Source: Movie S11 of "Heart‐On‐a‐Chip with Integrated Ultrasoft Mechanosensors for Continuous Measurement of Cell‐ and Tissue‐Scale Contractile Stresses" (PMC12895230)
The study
The authors grow small strips of engineered heart tissue between two flexible silicone (PDMS) pillars. Neonatal rat heart muscle cells are set in a fibrin/Geltrex gel together with ultrasoft polyacrylamide beads (edge-labelled microspherical stress gauges, eMSGs). Pillar bending reports force of the whole tissue; bead shape is used to estimate local stress.

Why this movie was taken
To watch a sensor inside live, spontaneously contracting tissue. It is a single-panel wide-field fluorescence view. Red is the bead's label, 0.2 µm fluorescent polystyrene nanoparticles (Texas Red channel) that mark its border; the cells and gel are not labelled in this channel. Beads are roughly 30-100 µm across. Scale bar 50 µm. No clock is printed, and the frame interval, fibrin concentration and culture day are not stated for this movie. No drug treatment is mentioned. This is the recording before the image processing used in the later movies.

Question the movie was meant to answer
What, if anything, happens to the position and shape of a sensor while the tissue around it contracts?

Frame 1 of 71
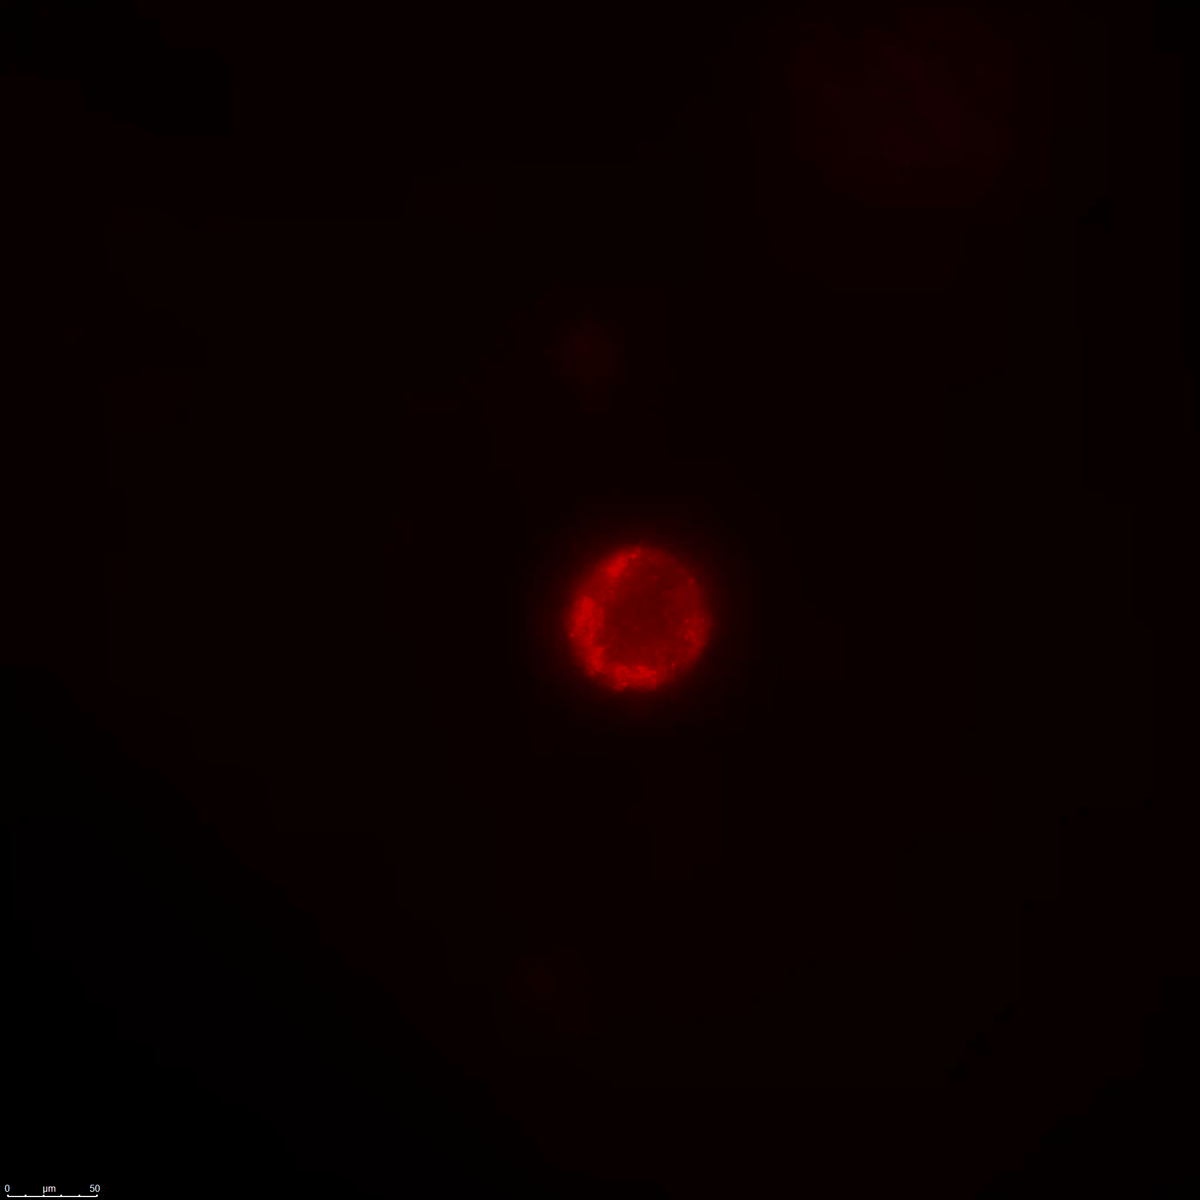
Heart muscle cells from newborn rats, embedded in a fibrin/Geltrex gel between two flexible pillars, make up this tissue, and they are dark here because only the sensor carries label. In engineered heart tissue of this kind, spontaneous action potentials admit calcium, which triggers further release from the sarcoplasmic reticulum; calcium binding to troponin lets myosin pull on actin, and gap junctions spread the excitation so that cells shorten nearly together. The cells pull on the gel and on each other, and the pillars report the summed force. The ultrasoft polyacrylamide bead samples that load locally: uneven stress should change its shape, whereas tissue shortening can carry it along without deforming it.

The nanoparticles outline one bead about 75-80 µm wide, far larger than a single neonatal myocyte, so it averages the pull of many cells. Its outline is nearly circular, so no strong directional distortion is evident in this plane; a uniform squeeze, or deformation along the viewing axis, would not show. The patchy rim probably reflects uneven nanoparticle coating, and its patches can serve as landmarks for displacement, rotation or strain. Fainter glows nearby are probably out-of-focus beads. One frame cannot tell whether the tissue is relaxed or mid-beat, so this shape is a provisional reference, not a proven stress-free state.

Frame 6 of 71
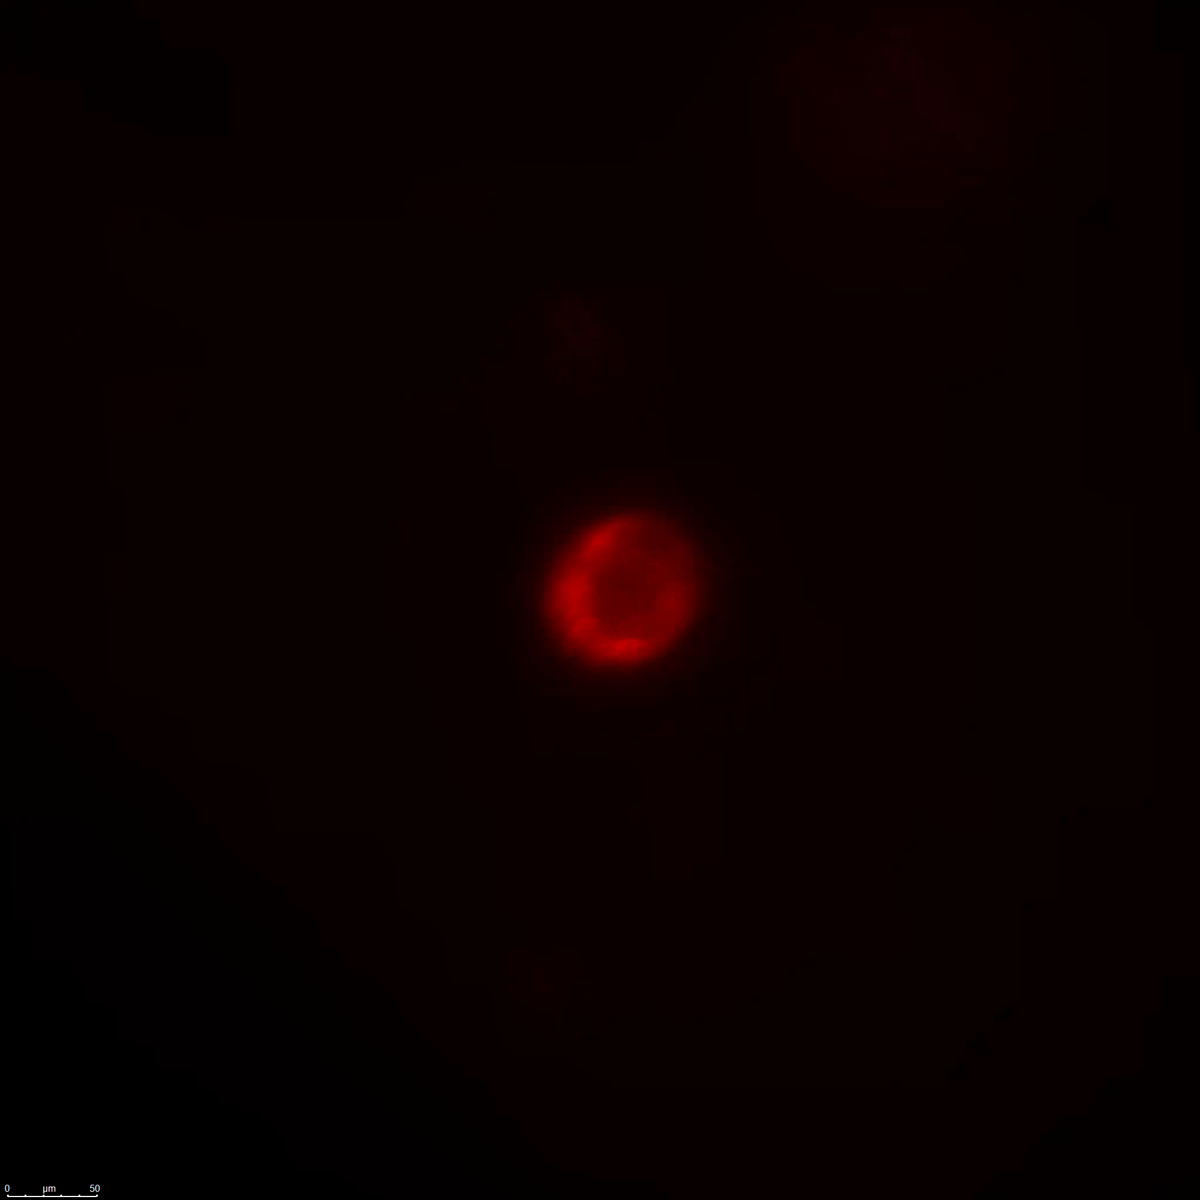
The heart muscle cells have probably begun a beat: after staying nearly still through frame 4, the tissue carries the sensor about 20 µm by frame 6. Most of that travel comes in the last step, following a small, mainly sideways shift at frame 5. The fainter, probably deeper or shallower bead nearby moves in a similar direction, so the surrounding tissue is being pulled along together, as expected if coupled myocytes shorten nearly together. The still period makes the frame 1 shape a better resting reference, though not a stress-free one.

The bead also becomes slightly oval, with its long axis oblique to its path, so smearing along the path alone does not easily explain it. Uneven stress from contracting cells is likely, but the nanoparticle texture has blurred, probably because the tissue moved the bead out of focus, so the strain cannot be measured reliably. The rim patches keep their order, showing little in-plane rotation.

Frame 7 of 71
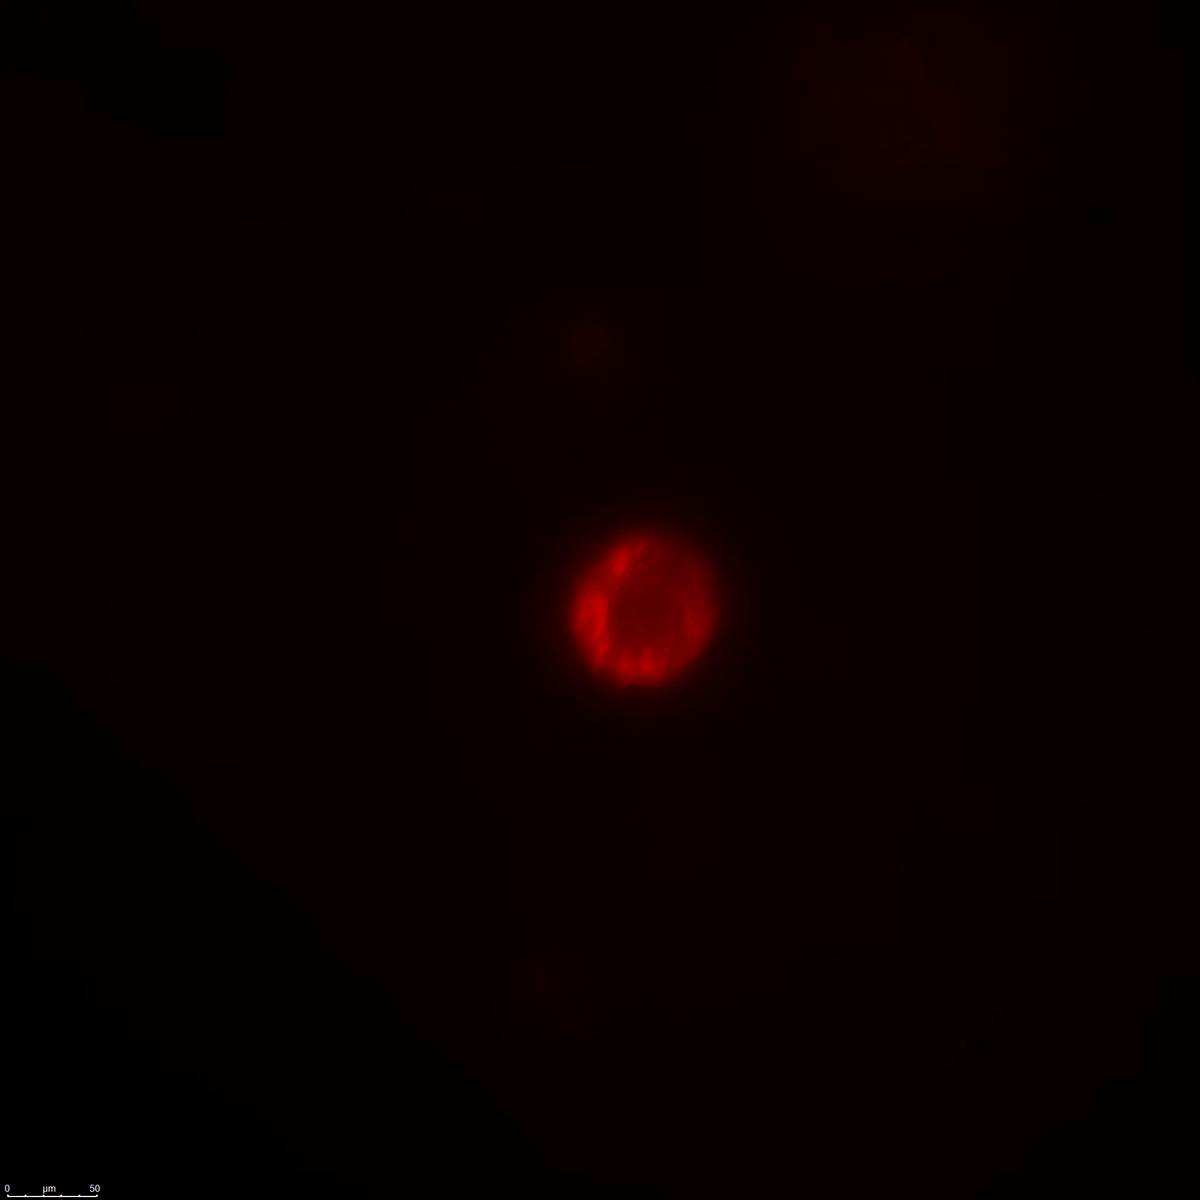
The tissue is probably relaxing from its first beat, because it now carries the sensor back toward where it began. The bead retraces about 15 µm, roughly across the long axis it had at frame 6, and ends about 5-6 µm from its frame 1 position. The fainter neighbouring bead makes a similar return, so this is again bulk transport by the tissue rather than a sensor slipping through its gel. The return path lies to one side of the outward one, so the tissue does not simply run backward along the same line.

A return this soon after the sweep fits myosin cross-bridges detaching as calcium is pumped back into the sarcoplasmic reticulum, with the gel and pillars recoiling; those molecular steps are inferred. The bead is now rounder, though still slightly elongated, and its nanoparticle patches are sharper. Release of an uneven load is possible, but a shift in focus could produce part of the rounding. The patches keep their order, so the bead has turned little. It has not yet stopped.

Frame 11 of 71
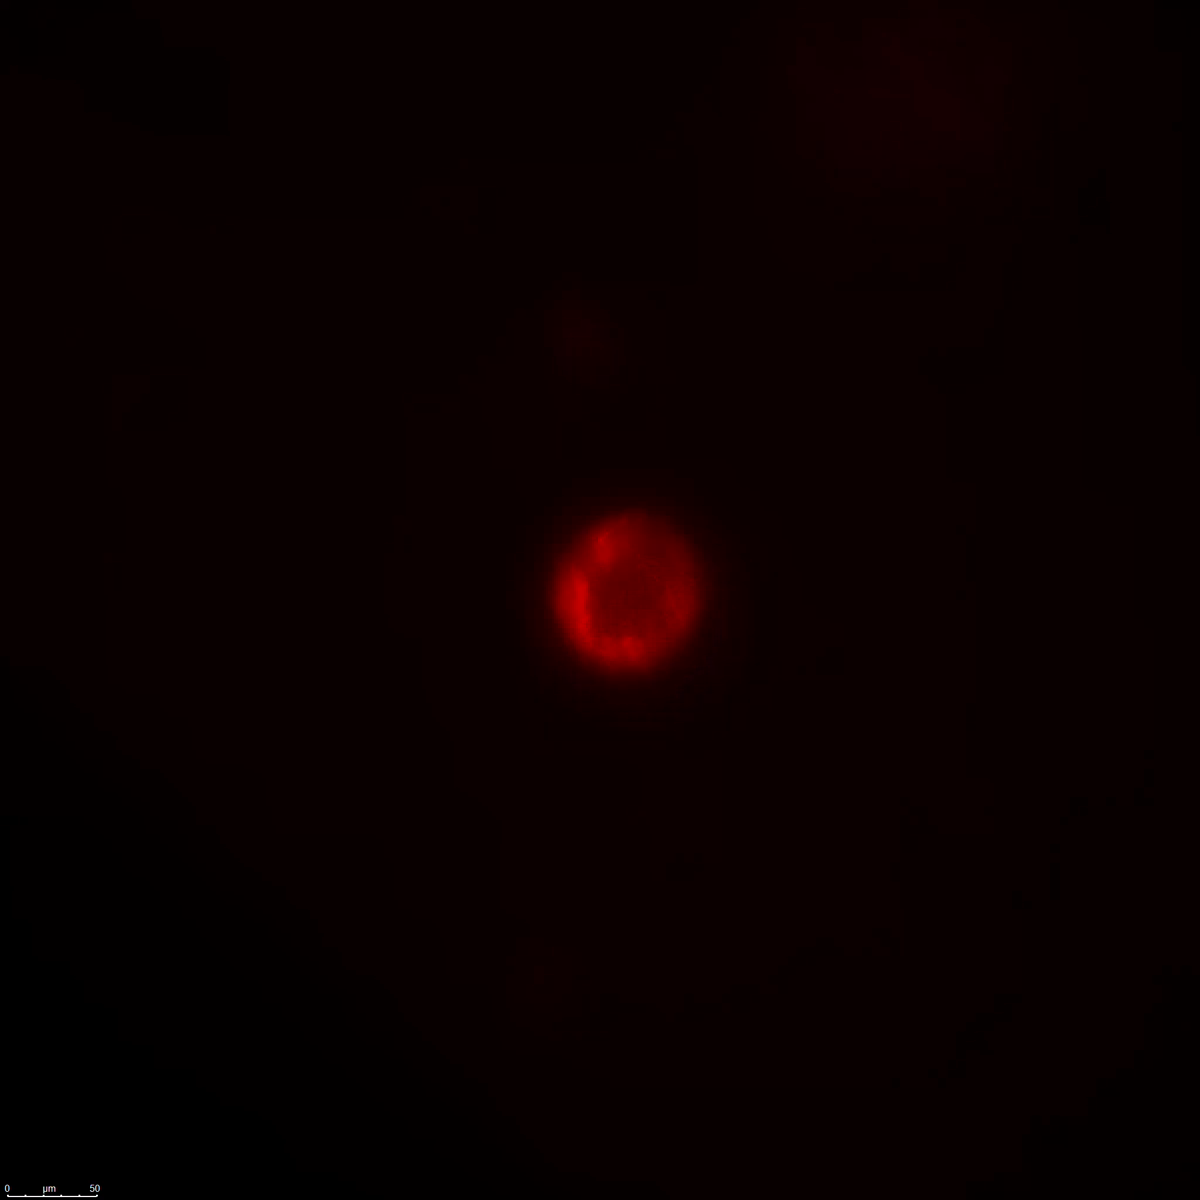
The tissue finishes relaxing and then probably starts a second beat. After frame 7 the sensor's travel slows from about 6 µm to only about 2 µm per frame, and by frames 8 and 9 it is within about 2-3 µm of its frame 1 position, almost circular and sharply outlined. That return of both place and shape strengthens the reading of relaxation, with calcium cleared and the gel and pillars recoiling.

The myocytes then sweep the bead about 16 µm toward the fainter neighbouring bead by frame 11; the neighbour follows, so transport is again shared. At frame 10 the bead looks strongly elongated along its path while its trailing edge has hardly moved, so motion during exposure probably adds much of that stretch. By frame 11 it is clearer but still about a tenth longer than wide, consistent with renewed uneven loading, although residual blur leaves the strain uncertain.

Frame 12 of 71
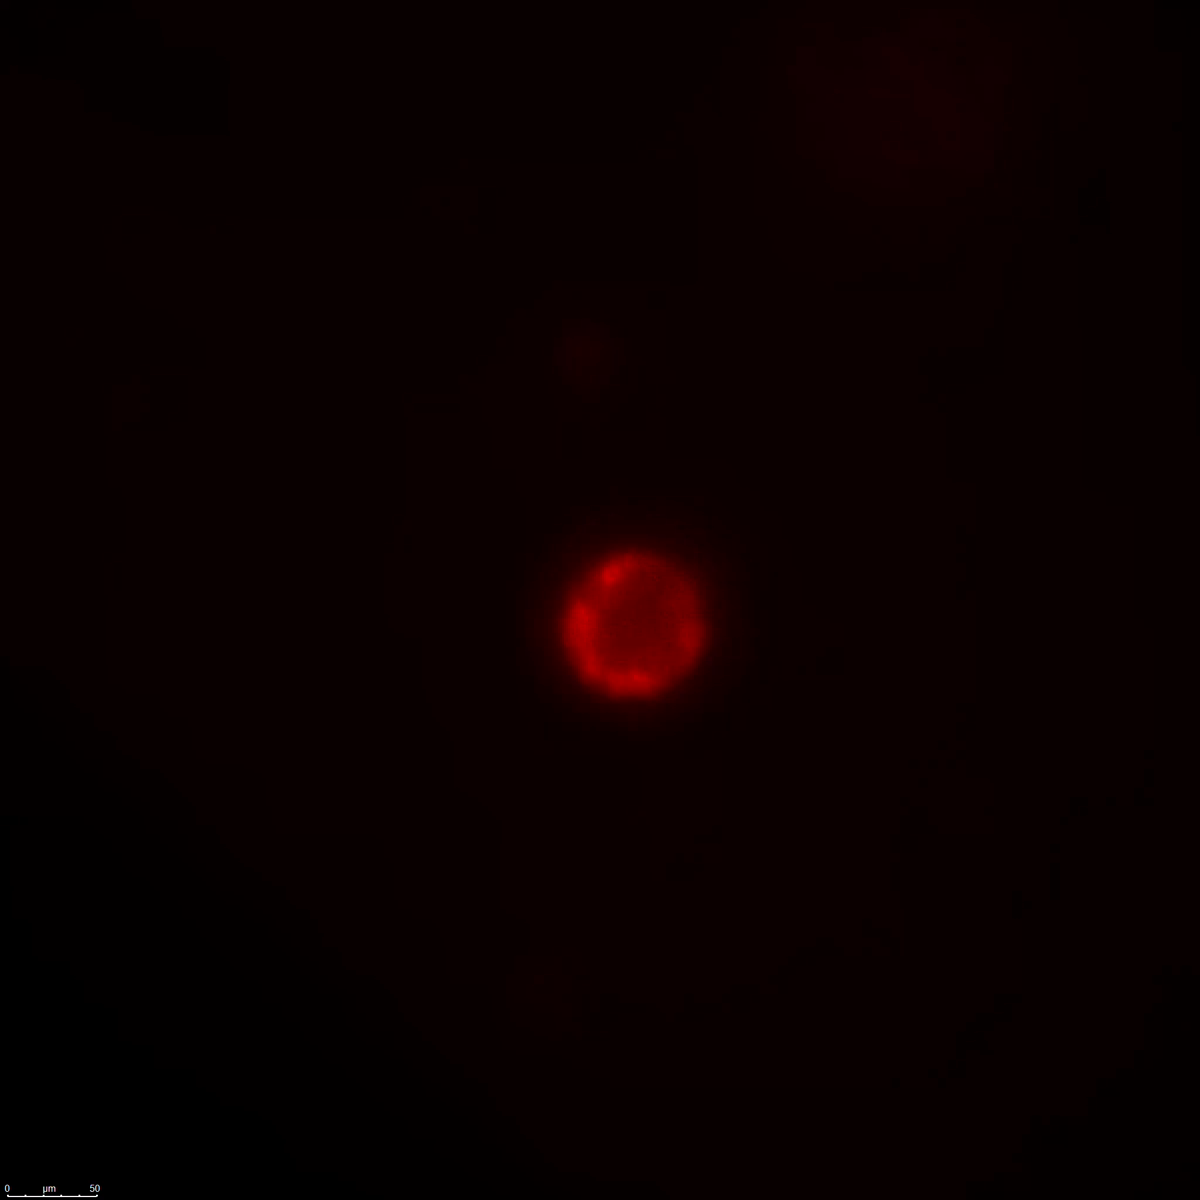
The tissue is probably relaxing from its second beat, with cross-bridges detaching and the stretched gel and bent pillars pulling the myocyte network back. In this single step it carries the sensor about 17 µm, returning it to within about 4 µm of its frame 1 position, and the faint neighbouring bead makes a similar return, so transport is still shared. As after the first beat, the return comes about two frames after movement began. This hints at a regular rhythm of roughly five frames per beat, still based on only two beats.

The bead becomes rounder, from about a tenth longer than wide to about 5%, its frame 1 shape. Its long axis shortens by about 4 µm while its short axis barely changes. A released elastic stretch should also widen it across that axis, so some of the lost length was probably blur. The sharper nanoparticle patches suggest the tissue has brought it back toward focus, which fits. The patches keep their places, so rotation remains small.

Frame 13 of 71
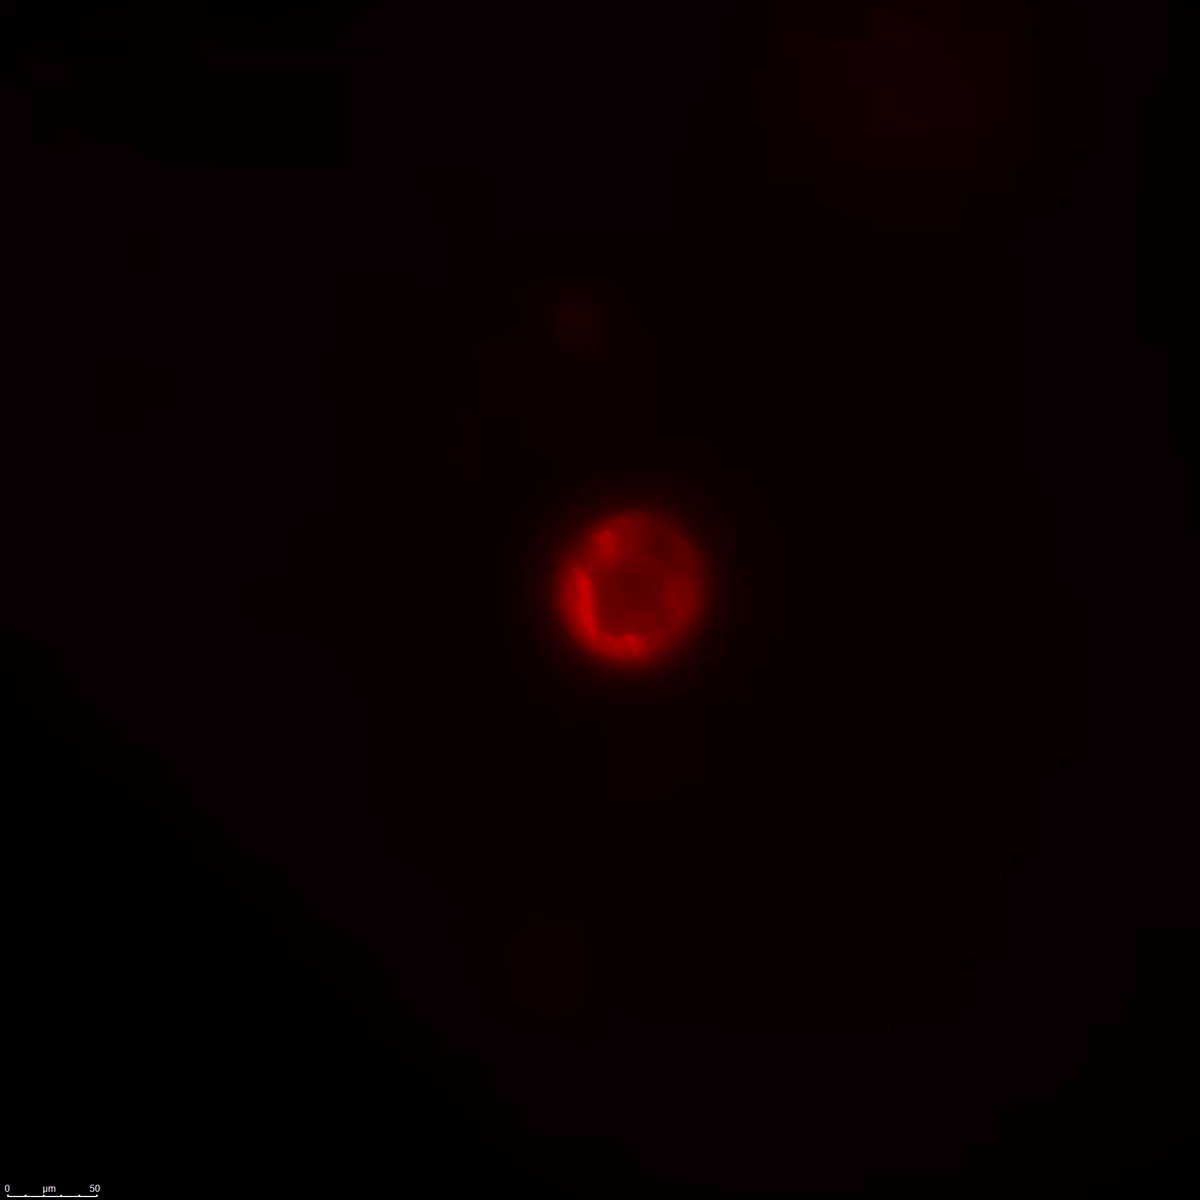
The myocytes have probably begun a third beat as soon as the second relaxed. The tissue reverses direction at once and sweeps the sensor about 20 µm toward the faint neighbouring bead, ending close to where frames 6 and 11 left it. Because the bead was within about 4 µm of its starting place at frame 12, this is a new shortening from near rest, not a continuation of the second. It follows the last start by only about three frames, so the suggested five-frame rhythm fails; a new calcium rise has re-engaged cross-bridges with almost no pause, or a pause too short for this sampling.

The neighbour moves almost equally, and the two stay roughly 150 µm apart. This stretch of tissue is therefore probably being translated by shortening elsewhere along the strip, with little net length change between the beads.

The sensor is about 9% longer than wide, along an axis oblique to its path, in the same general direction as at frame 6. Its nanoparticle patches keep their order but lie slightly inside a softer outline. The tissue has probably shifted it along the viewing axis, so apparent growth is not evidence of swelling, though a small uneven load is possible.

